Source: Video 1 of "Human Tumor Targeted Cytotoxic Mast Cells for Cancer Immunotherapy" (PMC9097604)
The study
The authors grow human mast cells from adipose tissue or blood, load their IgE receptor (FcεRI) with an IgE against the tumour antigen HER2/neu, and study how they interact with HER2/neu-positive cancer cells in culture and in mouse xenografts.

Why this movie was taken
It is the live-imaging co-culture of adipose-derived mast cells carrying anti-HER2/neu IgE with human breast cancer cells (BT474-1261 according to the text). Single-panel time-lapse confocal movie in a live-cell chamber. Labels give breast cancer cells as orange (MitoTracker Red in the methods) and mast cells as pink (CellTracker Deep Red); colours appear to be reassigned for display. Green is the CellEvent caspase-3/7 dye, a reporter of apoptosis; BT474-1261 cells also carry a GFP marker. The printed clock runs from Day 0 to Day 5, although the text says up to four days; frame interval not given. Scale bar 100 µm.

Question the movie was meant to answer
How do the IgE-loaded mast cells and the cancer cells behave together over days, and does the apoptosis signal change, where and when?

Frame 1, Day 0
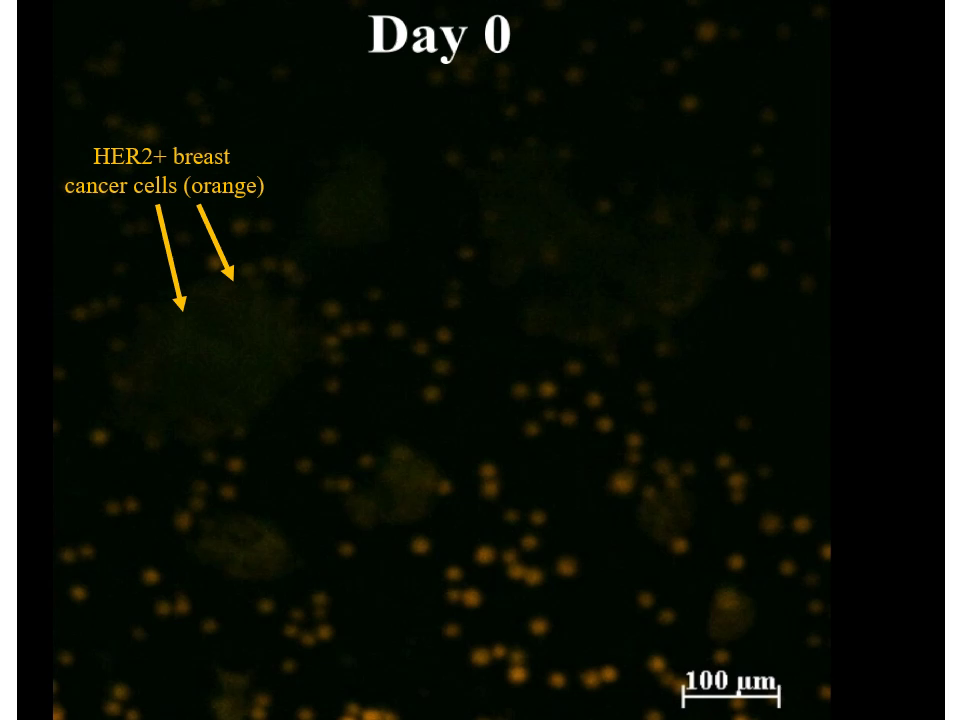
This co-culture pairs BT474 breast cancer cells, a HER2-amplified epithelial line that normally grows in compact islands, with human mast cells whose FcεRI receptors hold anti-HER2/neu IgE. Known mast cell biology gives the logic: dense HER2 on a tumour cell should crosslink the IgE, trigger Lyn and Syk signalling, and release granule contents and later cytokines such as TNF, some of which can push target cells towards apoptosis. The movie asks whether mast cells engage the tumour cells over days, and whether executioner caspases 3/7 then switch on, freeing the CellEvent dye to bind DNA and fluoresce.

At Day 0 the cancer cells sit in broad, faint islands, the largest nearly 200 µm across, and the arrows mark one of these. Many separate round cells, about 15–20 µm wide, lie between and beside them in the display channel assigned to the cancer label. They could be loose tumour cells, but their size and dispersal also fit mast cells, and no distinct mast cell signal is visible to decide. No cell shows a strong, nucleus-like caspase signal, so apoptosis appears low at the start. The islands' weak haze could be GFP or background, so it cannot be read as caspase activity.

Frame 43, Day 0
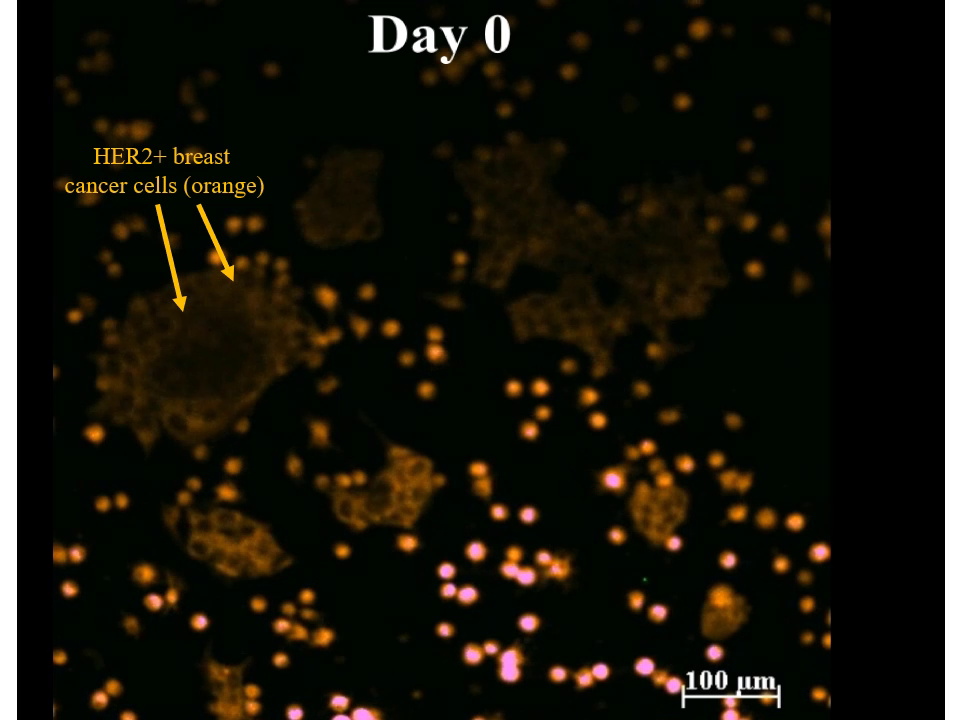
The two populations can now be told apart, and the tumour islands look like intact epithelium. Their MitoTracker signal sharpens into cytoplasmic rings around dark nuclei, the pattern expected of polarised mitochondria in living cells packed edge to edge. The signal rises in islands and single cells alike, so dye uptake, focus or display gain is more likely than a metabolic change.

Many of the scattered round cells gain the mast cell label where they already sit, brightest cells first. This favours the earlier suggestion that many are mast cells; their signal in the cancer channel is probably dye transfer or spectral overlap. Most barely move, but a few put out short, spiky processes, perhaps as they attach and spread. Some round cells touch island edges, but contact alone does not show FcεRI activation.

Caspase-3/7 signal stays essentially absent, with only one speck far smaller than a nucleus, and the islands' initial haze has faded, which argues against it marking apoptosis.

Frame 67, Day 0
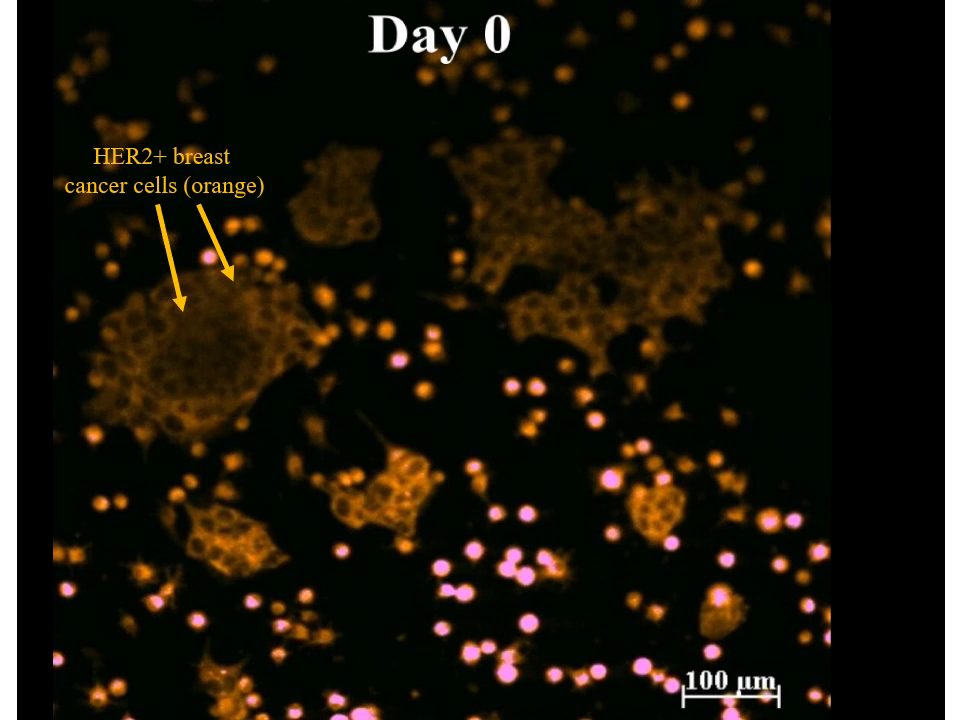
The tumour islands remain intact and living, and mast cell contact has not yet produced a visible response. Cancer cells hold their cobblestone packing, and their mitochondrial rings sharpen further. The small islands stay brighter than the large ones, and the largest has a dim centre; perhaps its piled-up core takes up less dye or lies out of focus.

More round cells show the mast cell label, including one abruptly at the largest island's edge and one in the open gap beside it. Another loses it while staying put, so the label near threshold cannot be used to count arriving mast cells. Most labelled cells stay round and nearly stationary, with no clear convergence on the islands. A few scattered cells look more angular or spiky, probably from adhesion.

The lone caspase speck has vanished without becoming a nuclear signal, making debris or noise likelier than a dying cell. Any FcεRI-triggered killing has not reached detectable caspase-3/7 activation.

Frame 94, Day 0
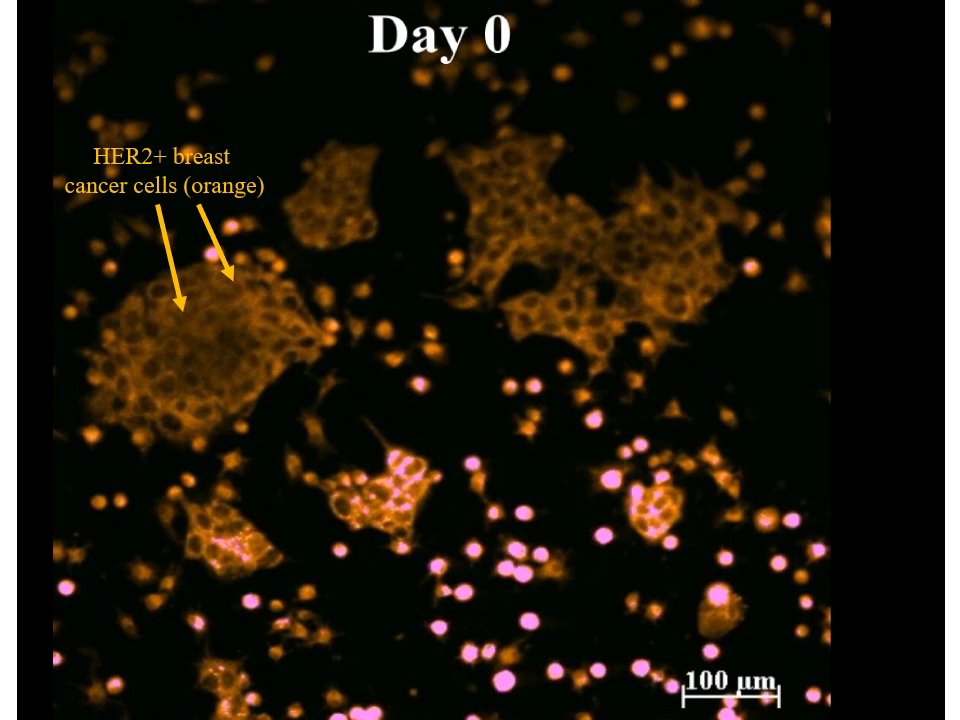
The small tumour islands now carry the mast cell label inside their own cells, so this signal no longer identifies mast cells on its own. It builds up gradually in the brightest MitoTracker cytoplasm, as patches and partial rings around dark nuclei, while the cobblestone outline persists. No stream of round cells enters the islands, so mast cell infiltration is unlikely. Dye leaking from mast cells or MitoTracker spilling into the far-red channel fits better; the preference for the brightest islands slightly favours spillover.

This weakens the earlier use of the label to identify scattered cells: round, separate shape is now the better clue. One labelled cell in the gap flattens and becomes angular as its label fades, suggesting that spreading thins its dye, while a round neighbour gains label.

The large islands remain cohesive, and individual cells become clearer even in the largest one's dim centre, favouring focus or dye uptake over a dying core. No nuclear caspase-3/7 signal appears, so there is still no evidence of killing.

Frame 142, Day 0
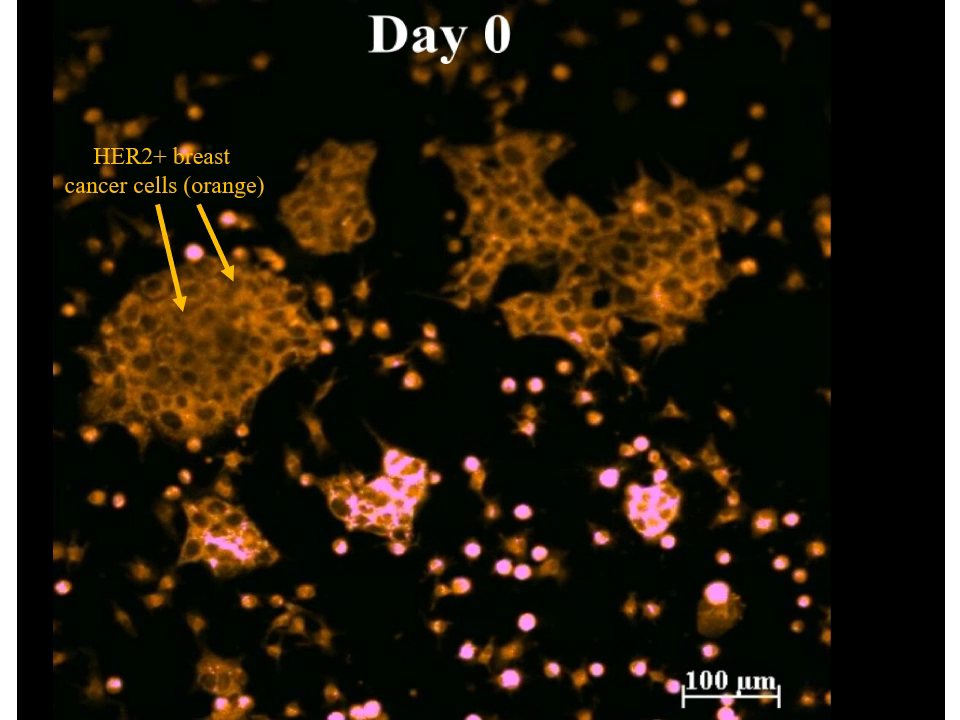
The cancer cells remain alive and cohesive, while the mast cell label shifts further towards the small islands. It fills more of their cytoplasm around nuclei that stay dark, without round cells visibly entering. Small new specks also appear at locally bright points in the large islands. This again fits MitoTracker spillover, although uptake of leaked dye remains possible.

Meanwhile, several scattered cells dim and lose the label where they sit, some becoming smaller or more angular. Probable causes are attachment and spreading, dye loss or a focus shift; degranulation cannot be inferred from this dye. One round labelled cell beside the largest island moves about a cell width, showing limited motility, but most stay nearly in place with no net gathering around the tumour cells.

Nuclei and cell outlines now resolve across much of the largest island's once-dim centre, strengthening the case against a dying core. Nuclear caspase-3/7 signal is still absent, so any IgE-triggered signalling has not yet produced detectable apoptosis.

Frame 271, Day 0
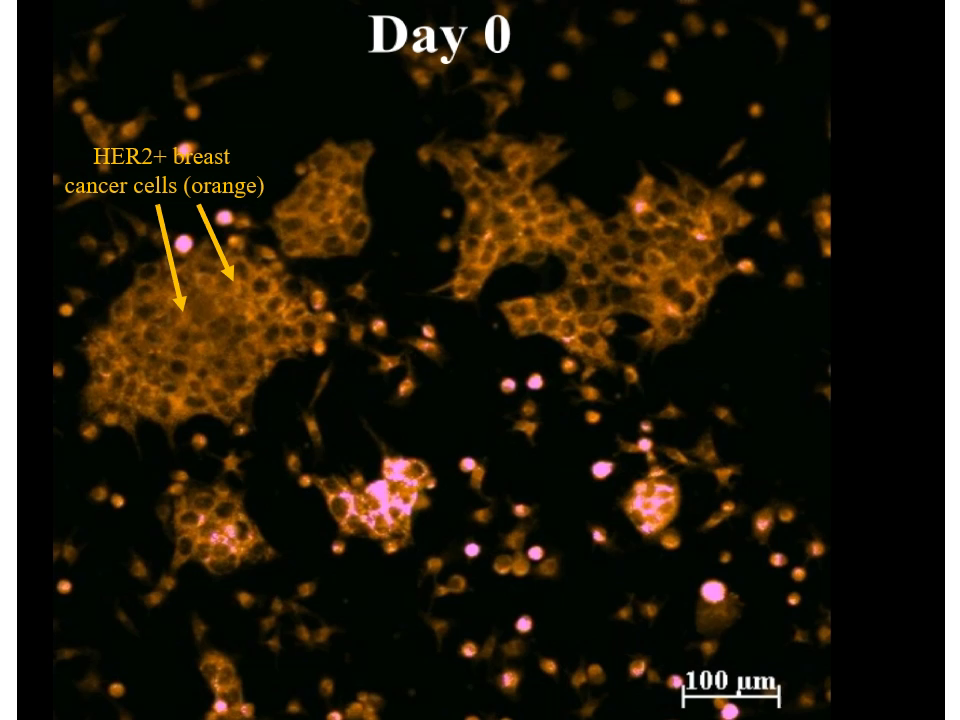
The cancer cells are still living, cohesive epithelium, with cobblestone outlines and MitoTracker around dark nuclei. The mast cell label in the small islands, after peaking early in this interval, now recedes. It falls to scattered patches in one island and thins in another, while the middle island keeps it mainly in its compact core. No round cells leave as it fades, so mast cells were probably not moving in and out. Neighbouring scattered cells lose the label where they sit, some still round, so spreading cannot explain all the loss. Dye loss, bleaching or falling spillover into the far-red channel is likelier; the earlier build-up in the islands was therefore transient.

More scattered cells are angular or elongated, consistent with continuing adhesion. The labelled round cell beside the largest island drifts by less than a cell width, and no gathering around tumour cells is visible. Nuclear caspase-3/7 signal remains absent, so killing is not yet detectable.

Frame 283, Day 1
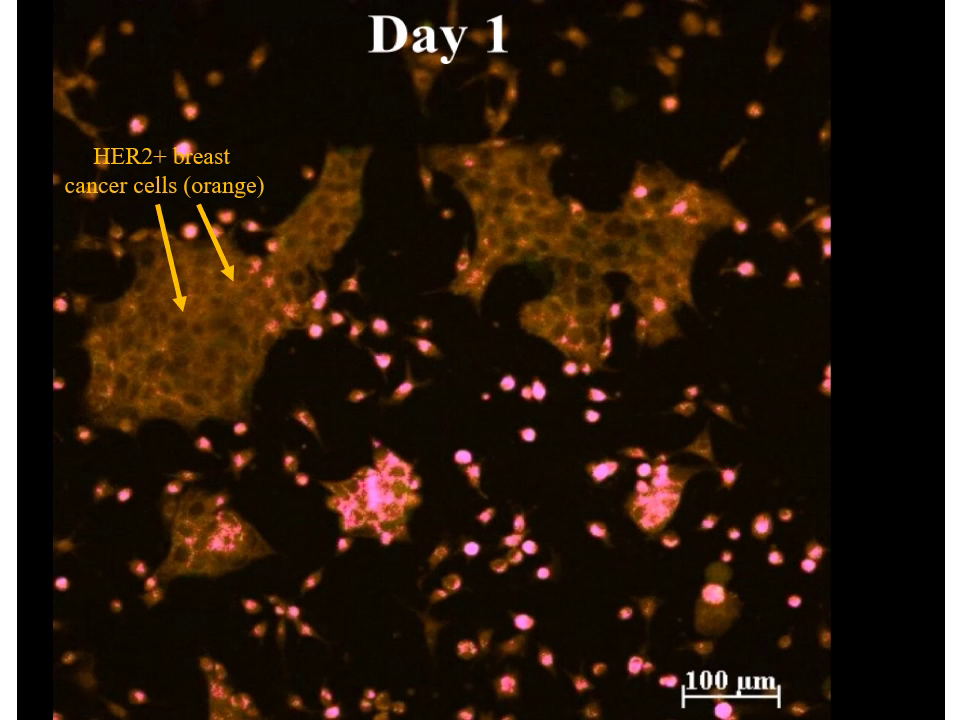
By Day 1 the cancer cells have moved as a cohesive epithelium: the largest island has joined the small island above it, closing the gap between them into a continuous cobblestone sheet. Spreading, perhaps helped by division, probably brought the edges into contact, where E-cadherin junctions could join them. The other large island has also reshaped, widening a cleft between its lobes while staying intact. Its smoother, concave margins suggest edge tension.

Mast cell label now appears in most scattered cells, and several labelled round cells sit at the merged junction, in the cleft and on one small island. Mast cell contact is plausible, but the whole image changes abruptly across a recording gap, so altered gain could explain much of the label's rise and MitoTracker's dimming.

The label within the small islands does not share that rise: its total is nearly unchanged, but it has become granular, so internalised dye in vesicles is possible, as is spillover. Faint, diffuse green-channel patches do not look nuclear and could be GFP, so clear caspase-3/7 activation is still lacking.

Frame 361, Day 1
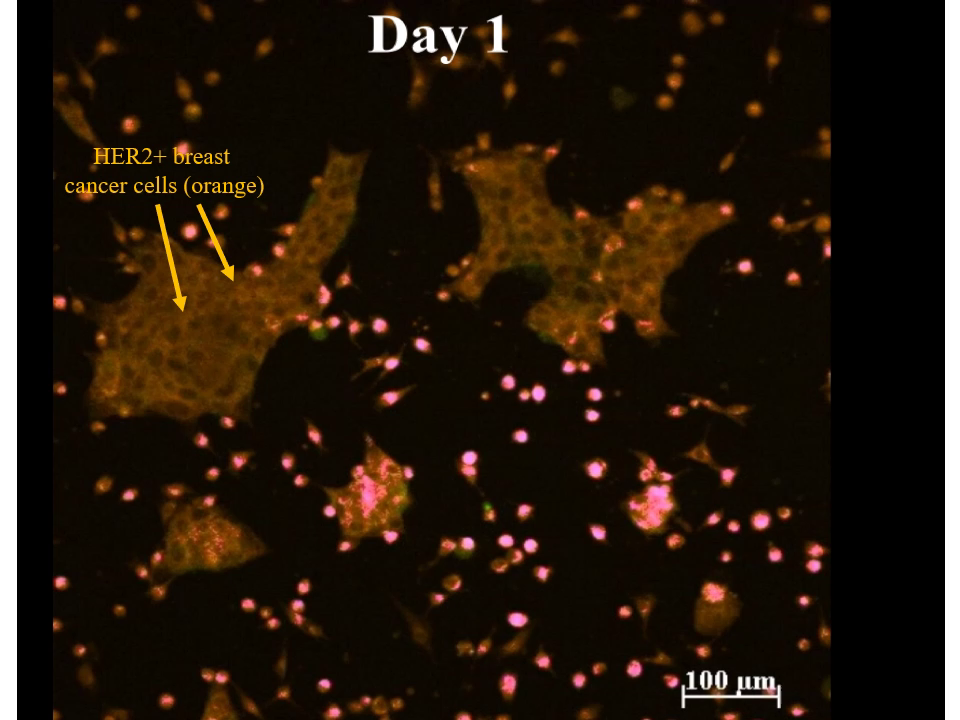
The cancer cells still behave as a living, contractile epithelium: the large island's lobes zip shut the upper part of the cleft that had opened between them, so that widening was temporary. Their edges meet about a third of the way through, probably by crawling and new cell-cell junctions, and leave a notch at the cleft's mouth. Meanwhile the island's outer margins pull in to smoother curves, its neighbour's upper arm narrows, and one small island retracts its attached fringe and rounds up quite suddenly, suggesting cortical tension or weaker attachment.

A mast cell stays in the notch, but most round cells in the gap hardly move. The sheet shows no breakdown beside them, so contact is not yet visibly destructive.

The first probable deaths are among scattered, mast-labelled cells. One small cell breaks abruptly into specks, as apoptotic bodies would, though without clear caspase signal. Then three labelled cells each grow a green-positive bulge: a shrunken, spiky one, a round one in the gap, and one at the largest island's edge, whose bulge reaches about 18 µm while its label is pushed into a cap. Ballooning like this fits blistering of a dying cell, although an adherent body could look similar. The mast cell label also falls by half or more within two small islands without visible cell exit.

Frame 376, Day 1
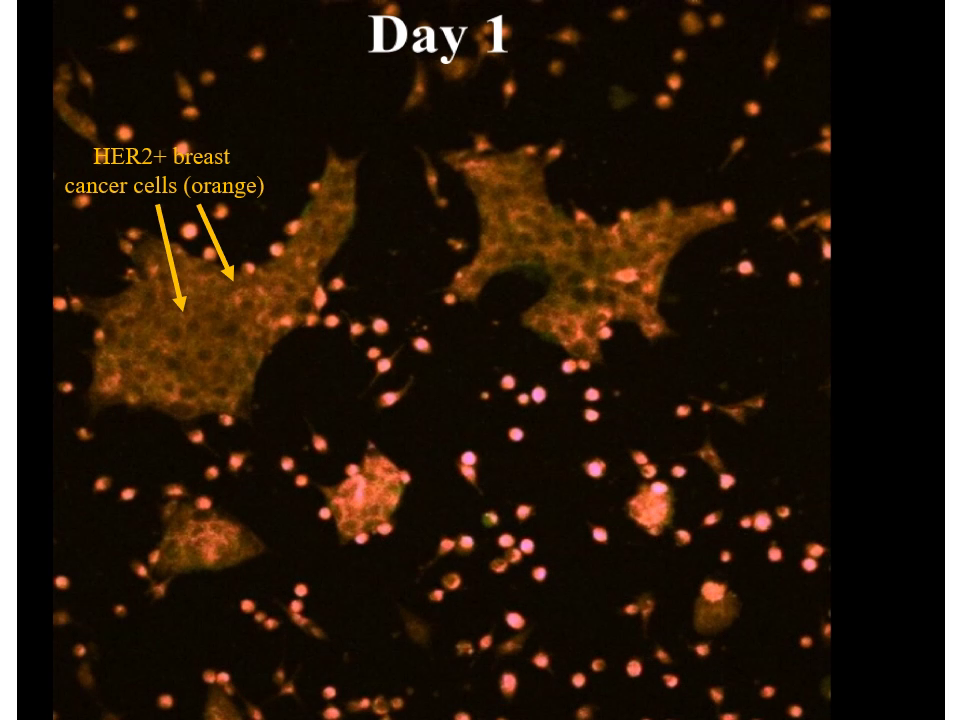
The cancer cells remain viable-looking epithelium. MitoTracker again outlines dark nuclei in a cobblestone pattern across the islands, so Day 1's earlier dimming was not lasting mitochondrial damage. The signal jumps in nearly all cells at once, across what looks like a splice, so gain or focus is the likely cause. The coarse mast cell label in the small islands gives way to even, ring-like cytoplasmic signal, again without visible cell exit, so it still cannot count infiltrating mast cells.

The round cells keep nearly the same positions while several spindle-shaped neighbours shift or change outline, so motility belongs mainly to the adherent cells. A round labelled cell now abuts the compact small island on the right, but that island stays cohesive.

The ballooning scattered cells take different courses. On the shrunken cell, the compact green-positive spot becomes a broader bulge that pushes the label aside. The labelled cell at the largest island's edge has lost its bulge and is left smaller and dimmer, as after membrane rupture. The round cell in the gap keeps its size and label while its bulge fades, so not every bulge shows a death. No wave of apoptosis has reached the islands.

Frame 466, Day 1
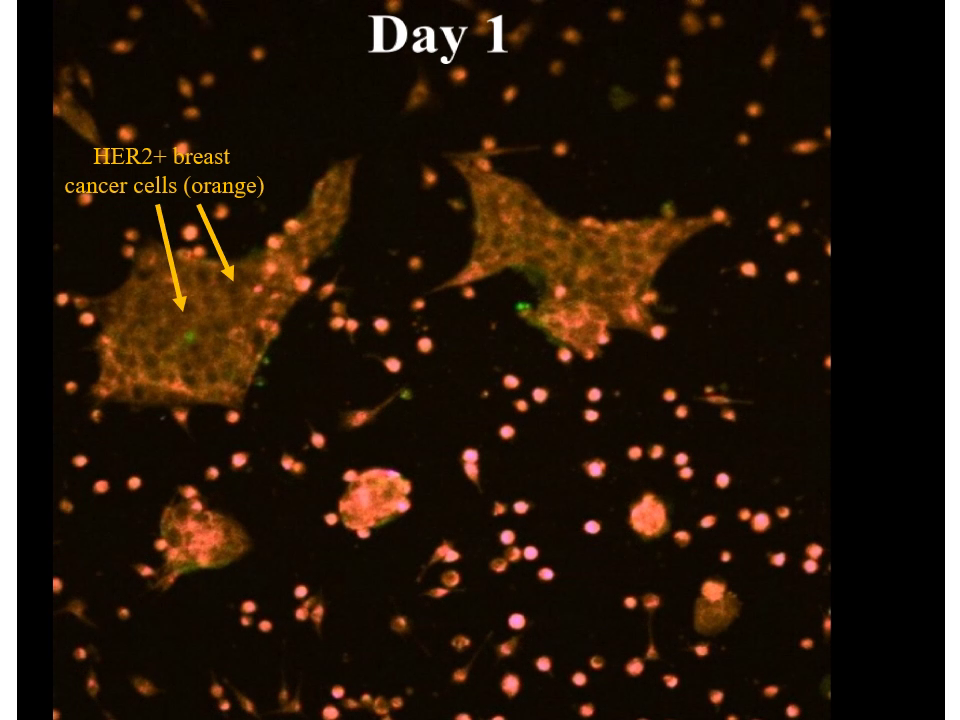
Executioner caspases 3/7 now appear to switch on in a few cells at the tumour islands, the first convincing sign of apoptosis there. At the notch of the right-hand large island, a compact CellEvent signal emerges midway through the interval, brightens and resolves into two spots, as a fragmenting nucleus or two neighbouring dying cells would. Smaller spots appear along the largest island's lower right margin, and late on one appears within its sheet. Another on the middle small island's rim fades again, perhaps as a dead cell detaches. Among the scattered cells, the shrunken labelled cell abruptly loses its green-positive bulge and is left as a small, dim remnant, as a burst mast cell would be.

Round, probable mast cells line several of these edges, so local killing is plausible, but ordinary turnover or shedding could look the same, and the dying cells could be mast cells. Most cancer cells keep their MitoTracker rings and cobblestone packing. Meanwhile the middle island rounds up and the right-hand large island draws one corner into a thin, taut point, suggesting contractile tension outweighs spreading.

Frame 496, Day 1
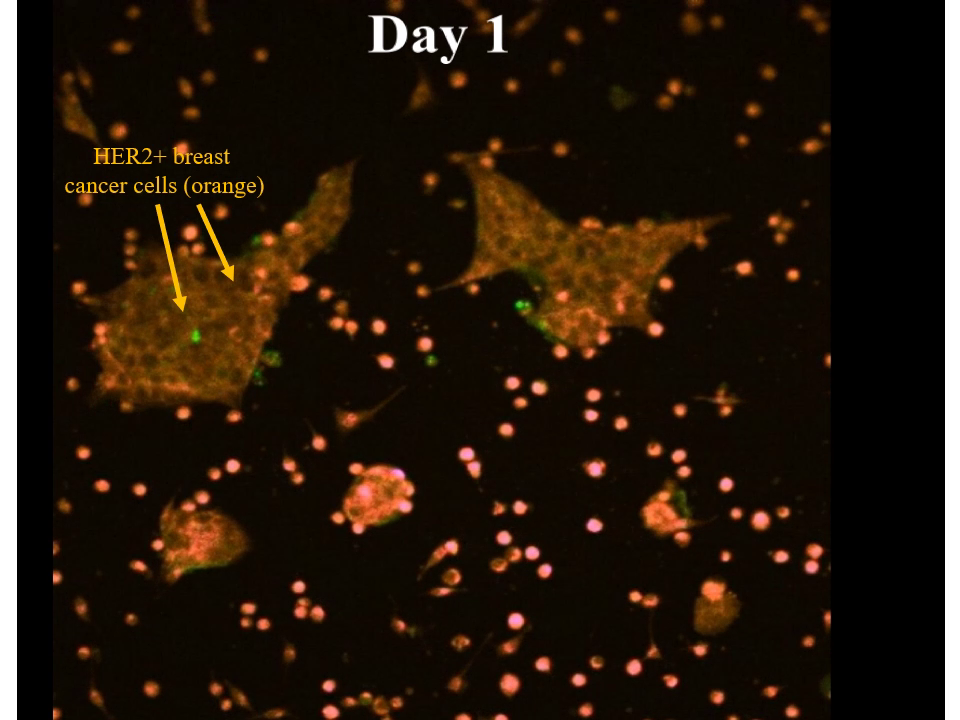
Apoptosis is becoming established at a few sites in the tumour islands rather than spreading as a wave. The caspase-3/7 signal inside the largest island persists, then brightens and becomes compact, as CellEvent bound to condensing chromatin would; this strengthens the case for a dying cell in or on the sheet. At that island's lower right margin, small spots grow into rounded clumps, probably dying cells being shed, while the notch pair on its neighbour stays bright. Fainter signal along the margins could be GFP.

The compact small island on the right holds its shape for most of the interval, then abruptly becomes ragged. One side loses MitoTracker and shows a patchy green-channel signal, which fits local death and detachment, though flattened GFP-positive cells could look similar.

Round, probable mast cells remain near these sites, but quiet edges carry them too and no net gathering is visible. Local mast cell killing is therefore possible, not shown, and most cancer cells keep their cobblestone packing.

